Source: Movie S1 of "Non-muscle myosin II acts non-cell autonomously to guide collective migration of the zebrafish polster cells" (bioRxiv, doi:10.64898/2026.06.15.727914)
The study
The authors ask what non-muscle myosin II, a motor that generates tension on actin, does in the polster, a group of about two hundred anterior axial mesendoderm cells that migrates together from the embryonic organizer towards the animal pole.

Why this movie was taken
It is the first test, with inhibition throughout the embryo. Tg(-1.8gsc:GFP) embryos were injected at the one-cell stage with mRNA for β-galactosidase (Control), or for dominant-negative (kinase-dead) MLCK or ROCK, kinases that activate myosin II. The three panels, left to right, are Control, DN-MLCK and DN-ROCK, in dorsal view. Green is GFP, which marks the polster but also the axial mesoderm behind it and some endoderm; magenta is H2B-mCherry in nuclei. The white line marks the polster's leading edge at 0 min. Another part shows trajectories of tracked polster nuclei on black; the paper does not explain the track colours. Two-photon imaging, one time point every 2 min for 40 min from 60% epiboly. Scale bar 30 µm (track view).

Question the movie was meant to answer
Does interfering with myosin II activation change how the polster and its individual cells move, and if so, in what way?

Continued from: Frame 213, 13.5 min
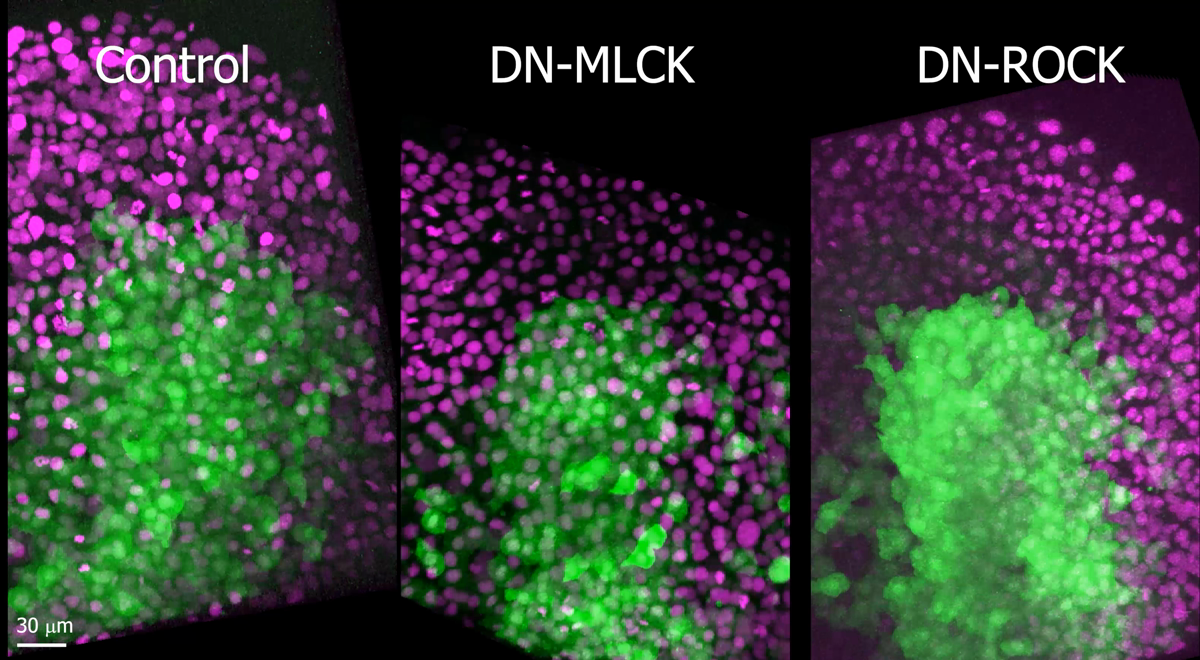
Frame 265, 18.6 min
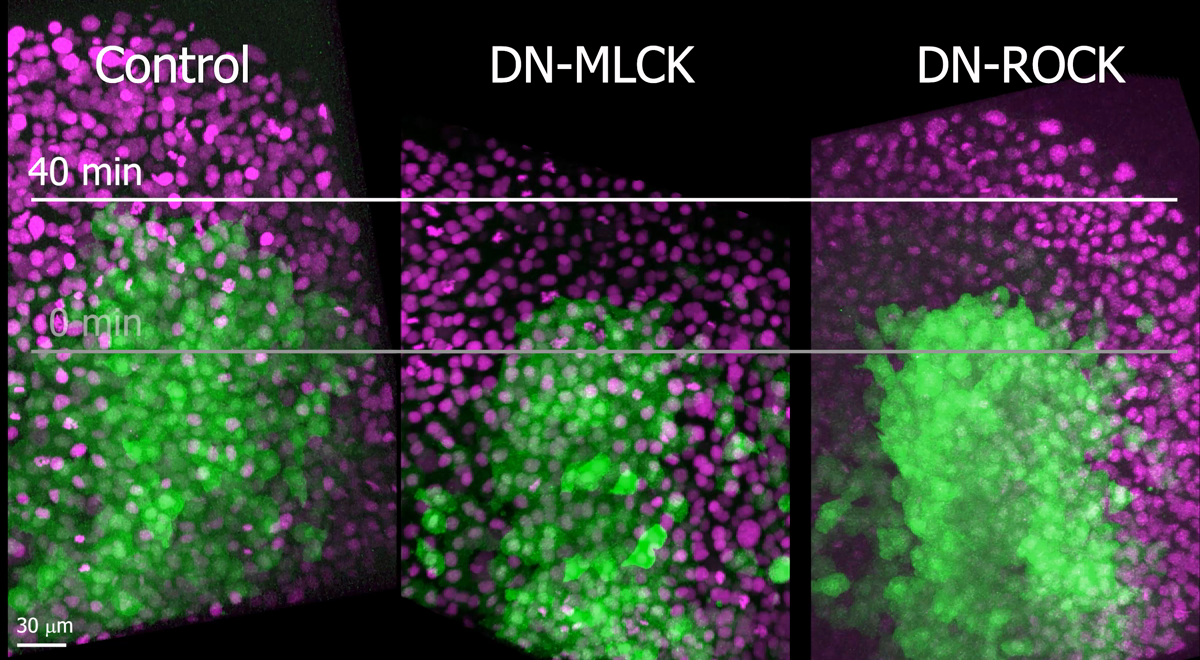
The control polster has migrated about 85-90 µm toward the animal pole over 40 min, roughly 2.2 µm/min and typical of unperturbed zebrafish (2.3 µm/min, PMC4339552), while the DN-MLCK and DN-ROCK polsters have gained only about 40 µm. No new movement occurs here: all three embryos are held at their last time point, with start and end lines added for comparison.

The tissue around these fronts has moved differently, however. Over the same 40 min, nuclei ahead of the control front shift about 15 µm animalward, whereas those of DN-ROCK shift about 10 µm and those of DN-MLCK about 25-30 µm toward the margin. Measured against those nuclei, the fronts advance about 70, 50 and 65-70 µm. Much of the DN-MLCK deficit could therefore be tissue or embryo movement rather than weaker crawling.

Lowering either kinase thus roughly halves net group advance without stopping it, through weaker traction, body retraction or coordination, or through altered ectoderm, since inhibition is embryo-wide. Mesendoderm and overlying neuroectoderm are mechanically coupled (PMC12227548), so neither tissue is a fixed reference. Front position cannot tell slower cells from wandering ones; that needs nuclear tracks.

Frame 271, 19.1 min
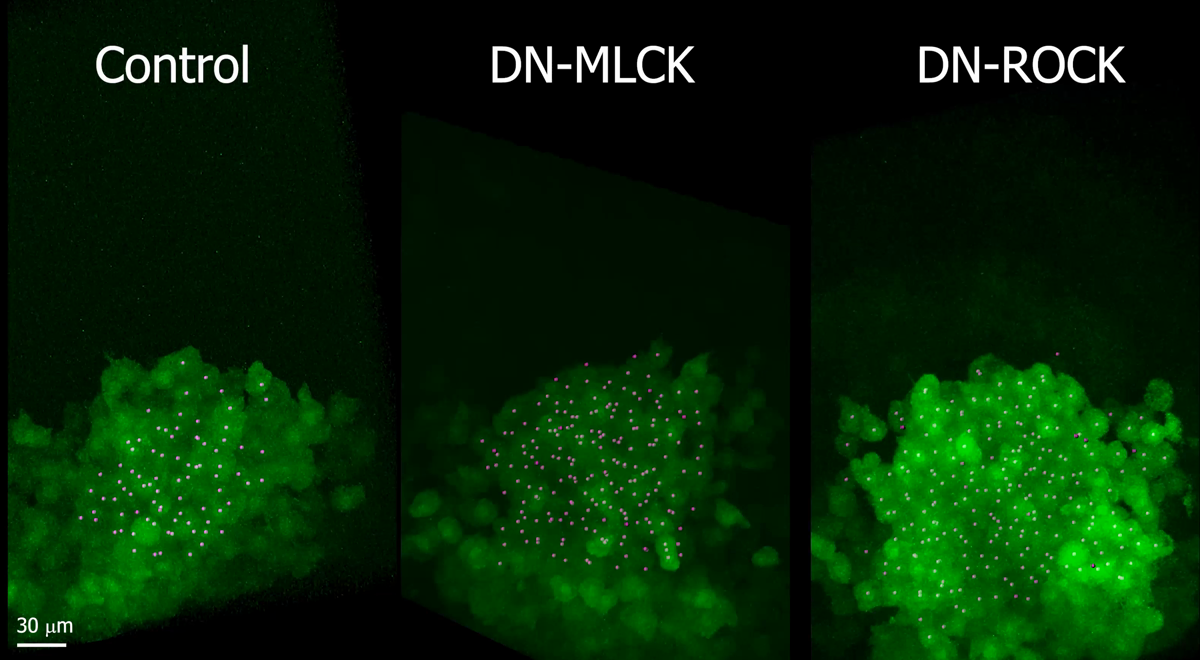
The embryos have not moved on: the movie returns to the start of the same 40 min, with the control front back at its starting position, so the apparent retreat is not cell behaviour. Each dot now marks one tracked polster nucleus, which lets the slower group advance be split into its possible causes. If cells lacking contractility simply crawl slowly, their paths should be short but straight and parallel; if they lose alignment, paths should be winding or divergent. Movement of the whole tissue would add the same shift to every path.

Fewer nuclei are marked in the control, about 80, than in the DN-MLCK and DN-ROCK embryos, about 190 and 225. This probably reflects tracking or selection, so it should not be read as cell number. Some DN-ROCK dots lie on loosely attached flank cells, which could add to any spread in direction.

With the other nuclei hidden, control and DN-MLCK also show separate GFP-positive cells beside the group, so these are not a DN-ROCK feature; many may be endoderm. DN-ROCK cells still look rounder, while control leaders bear fine, spiky protrusions.

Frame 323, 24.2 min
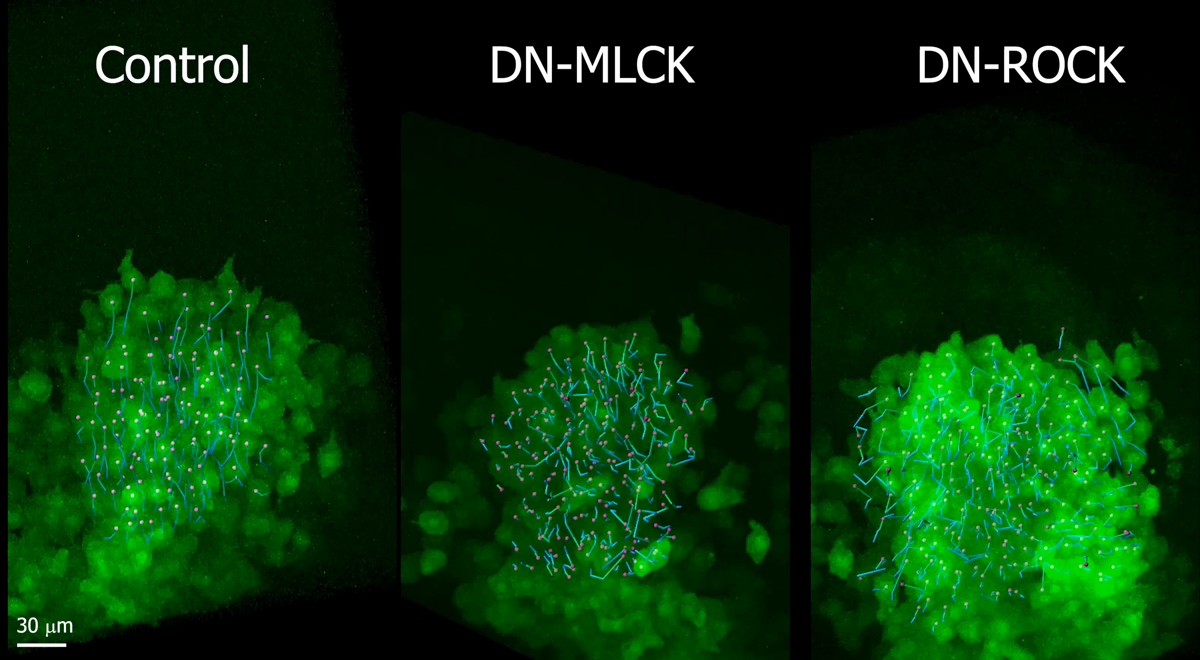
The control polster cells migrate as an aligned group, whereas cells with lowered MLCK or ROCK activity keep moving but with little shared heading. Control nuclei leave long, nearly parallel tracks toward the animal pole while their front advances about 53 µm. DN-MLCK and DN-ROCK tracks bend sharply and point in many directions, and their fronts gain only about 15-20 µm. DN nuclei also take shorter steps, with medians of about 3-4 µm per update against 6 µm in the control, so the group deficit combines slower displacement with a weaker shared direction.

The disorder runs through the interior of both DN groups, so loose flank cells cannot explain it; some DN-ROCK flank cells even move animalward and toward the midline. Myosin II probably helps cells stabilize polarity or read tension from neighbours through cadherin contacts. Embryo-wide inhibition leaves outside causes open, and in DN-MLCK the marginward movement of surrounding tissue could turn modest animalward crawling into apparently mixed headings. Some abrupt sideways segments, especially in dense DN-ROCK regions, could be tracking errors, but kinks recur across both groups.

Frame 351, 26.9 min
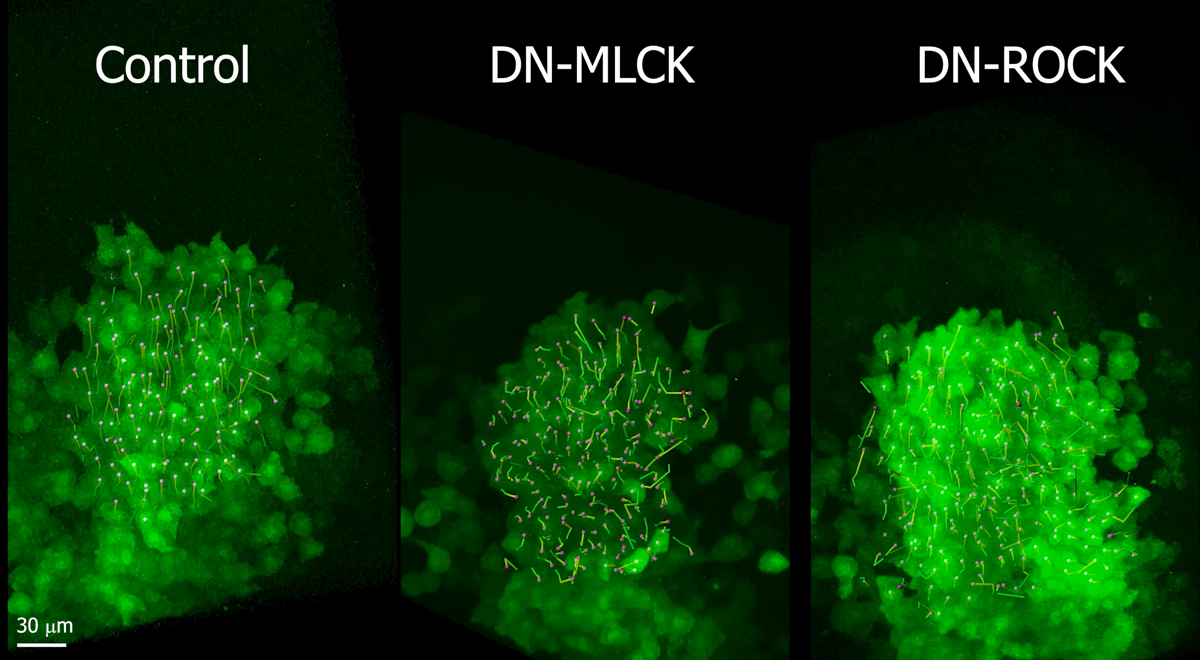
The DN-MLCK and DN-ROCK polsters make their best progress here, each front gaining roughly 15-18 µm against about 25 µm in the control, yet their cells still do not move as one. This is the catch-up already seen on the first pass, so it is not independent evidence. Forward bias survives, especially in the anterior DN-MLCK cells, whose tracks mostly run animalward, while flank tracks turn outward and rear ones stay short and mixed. Many DN-ROCK interior tracks still kink or run sideways. Control paths remain largely parallel, apart from a few oblique ones at the flank. All tracks now show only recent movement, so their shortening does not mean slowing.

At the DN-ROCK flank, a notch opens and cells there separate, perhaps because divergent movement strains contacts. Beside the DN-MLCK group, a separate GFP-positive cell, possibly endoderm, extends processes in several directions. Lowered contractility thus leaves protrusion intact but probably weakens its shared alignment.

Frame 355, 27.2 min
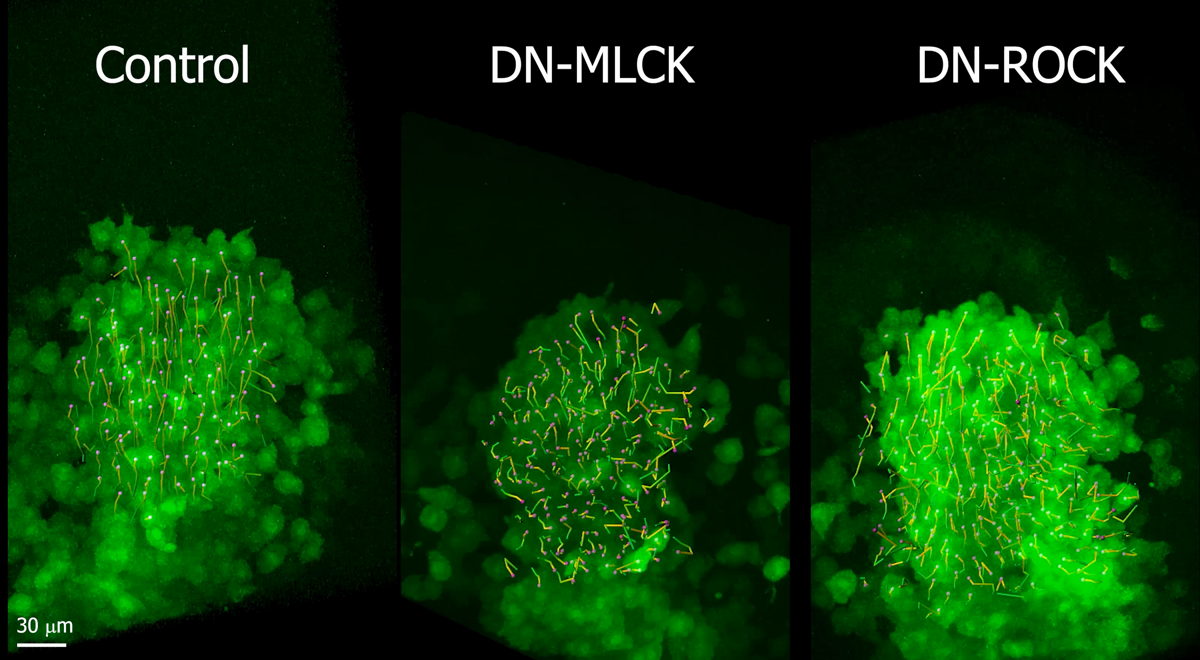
The DN-ROCK polster still moves animalward without its cells agreeing on direction. Its front gains roughly 10 µm and a rounded cell now bulges ahead of it. Nuclei on one anterior side run in near-parallel animalward paths, while many in the interior and on the notched flank kink, cross or go sideways. Alignment is therefore lost unevenly, and the group's net advance is an average over poorly coordinated cells. A small gap also opens beside an anterior flank cell, in line with weaker cohesion there.

The control front gains about 5 µm and its tracks stay parallel. The DN-MLCK front hardly moves, and one nucleus at its anterior edge has a path that doubles back, as if that cell lost its polarity, although a tracking error is possible. The separate spiky cell beside this group has become more compact and lies closer to it.

Tracks look longer in all three embryos, probably because more of their history is now displayed, so this does not mean faster movement.

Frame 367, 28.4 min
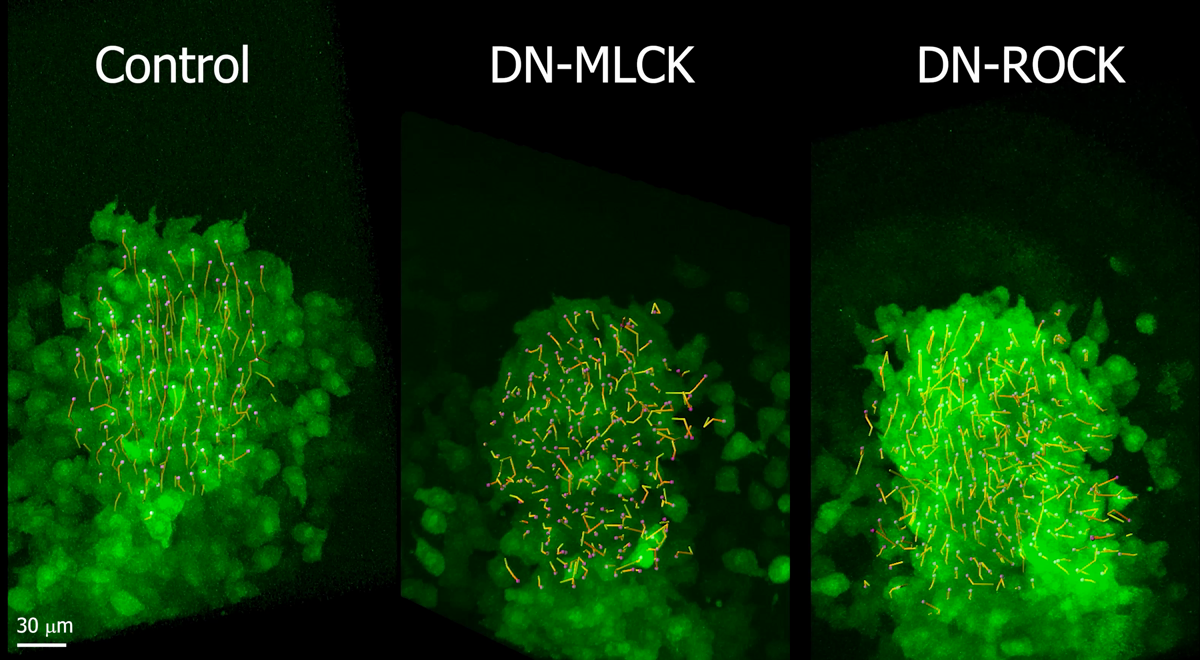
The control polster cells keep turning protrusion into shared forward movement. Several leaders now bear pointed processes facing the animal pole, and the front gains roughly 7-8 µm in about one update. Nuclei well behind the front also move animalward on mostly parallel paths, so direction is aligned through the group rather than only in its leaders. The rearmost marked nucleus moves less, perhaps because that part elongates or follows more slowly.

The DN-MLCK front makes no clear advance, although its cells are not idle: tracks on one flank run sideways and then turn obliquely, and the nucleus that doubled back at the anterior edge now nearly closes a loop. Such displacement cancels out, although this loop could be a tracking error. The DN-ROCK front creeps only a few micrometres, while a flank cell extends a pointed process outward beside a persistent notch. Low contractility thus probably leaves protrusions poorly oriented across the group.

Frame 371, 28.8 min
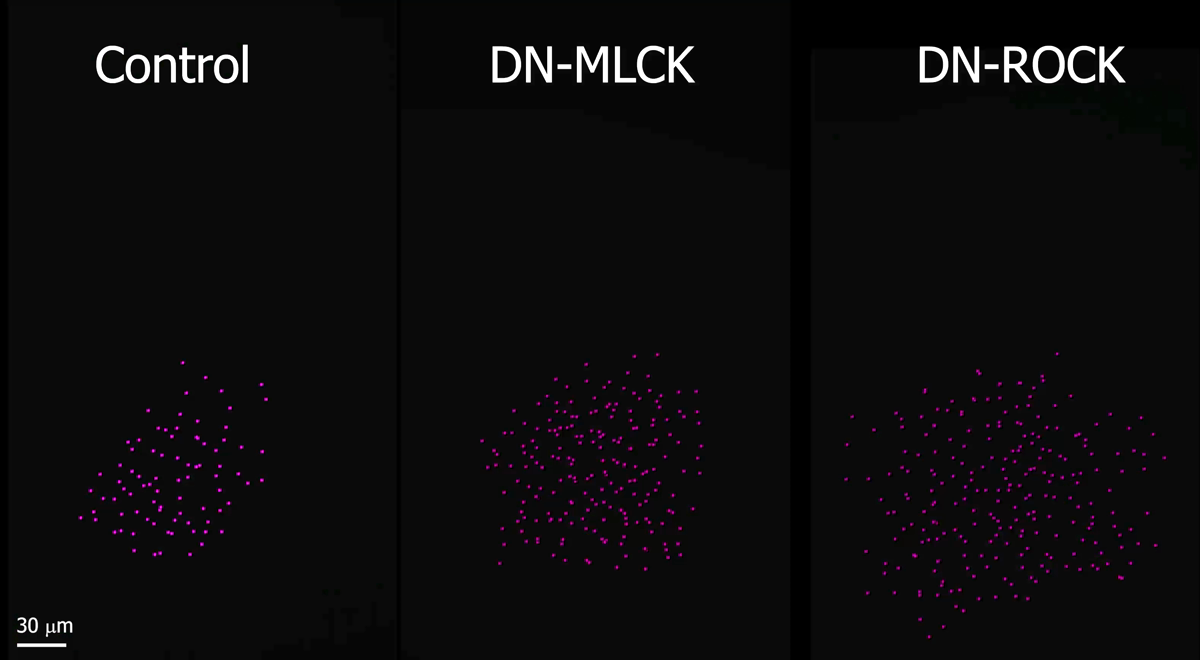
The polster cells have not retreated: the movie has gone back to the start of the same 40 min, now showing only tracked nuclei without tails, so no new behaviour is visible yet. The reset does give a nuclear check on group advance. Between this start and the late positions at 28.4 min, the foremost marked nuclei differ by about 80 µm in the control but only about 25 µm in DN-MLCK and DN-ROCK, so the slower DN fronts reflect cell bodies that moved less, not just shorter protrusions.

The control's rearmost nuclei gain far less than its leaders, which fits elongation of the polster as it migrates, unless tracks were added or lost there.

The DN-ROCK nuclei already start in a broader array, nearly 200 µm across against about 115 µm in the control. Low ROCK activity may have loosened or poorly compacted this group before imaging, but the choice of tracked cells could also explain it.

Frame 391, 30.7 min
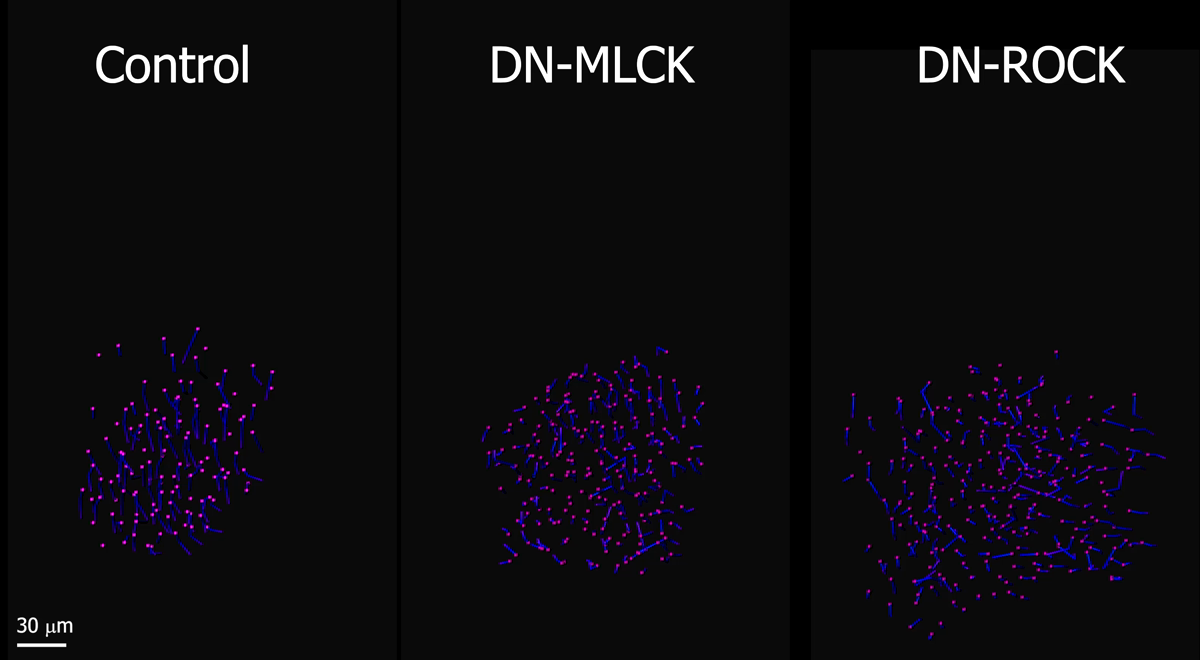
The same opening minutes, replayed without the tissue, show that the loss of alignment begins at once and does not build up over the 40 min. Control nuclei lay down short tracks, mostly parallel along the animal-vegetal axis. DN-MLCK tracks are of mixed direction, especially toward the rear. In DN-ROCK, nuclei on one flank run animalward, while many in the interior and on the other flank move sideways or obliquely. The foremost DN nuclei gain almost nothing, so their movements largely fail to add up to group advance, probably because low contractility weakens the polarity neighbours share.

Some of this disorder is suspect: a few dense interior DN-ROCK tracks jump roughly 20-30 µm in the first update, and a couple of rear DN-MLCK tracks jump almost as far, while their neighbours barely move. That is faster than these cells plausibly crawl, so they are probably mislinked nuclei. Shorter, misaligned tracks elsewhere are more credible.

Tail-less dots now appear at the control front, so tracks are added over time and the foremost nuclei are not all the same cells; the marked group's width hardly changes, about 115 µm.

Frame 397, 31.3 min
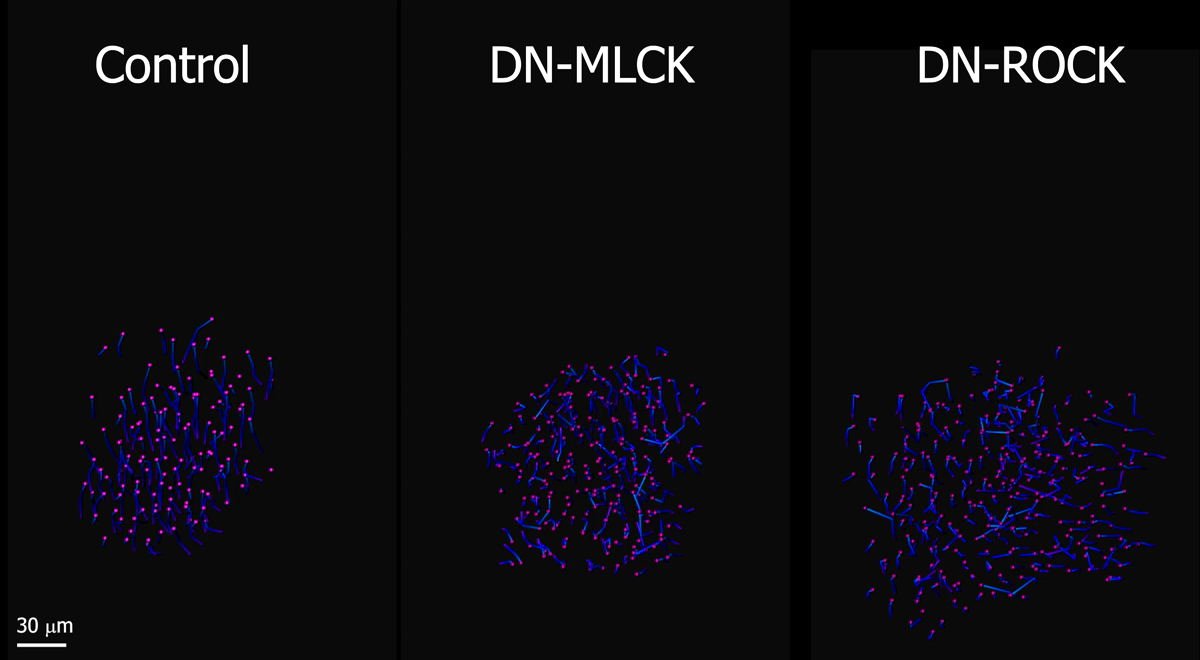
The control polster cells share a direction across a single step, whereas cells with lowered MLCK or ROCK activity move without adding much to group advance. Control leaders that had no tails at 30.7 min now lay down tracks toward the animal pole, and most front nuclei gain about 5-8 µm. The interior runs nearly parallel to them, so leaders and followers are aligned; one leader veers obliquely, so the alignment is not perfect.

The foremost DN-MLCK and DN-ROCK nuclei gain a few micrometres at most. Near the DN-ROCK front, a nucleus that had been heading animalward turns sharply and moves about 10 µm sideways, as if its polarity were not stabilized, probably because contractility is low.

The longest new segments are less trustworthy: a DN-ROCK flank nucleus shifts about 17 µm outward, and DN-MLCK shows further jumps of 20 µm or more beside slow neighbours. Mislinking therefore probably affects both groups. The shorter turns remain the better evidence for lost alignment.

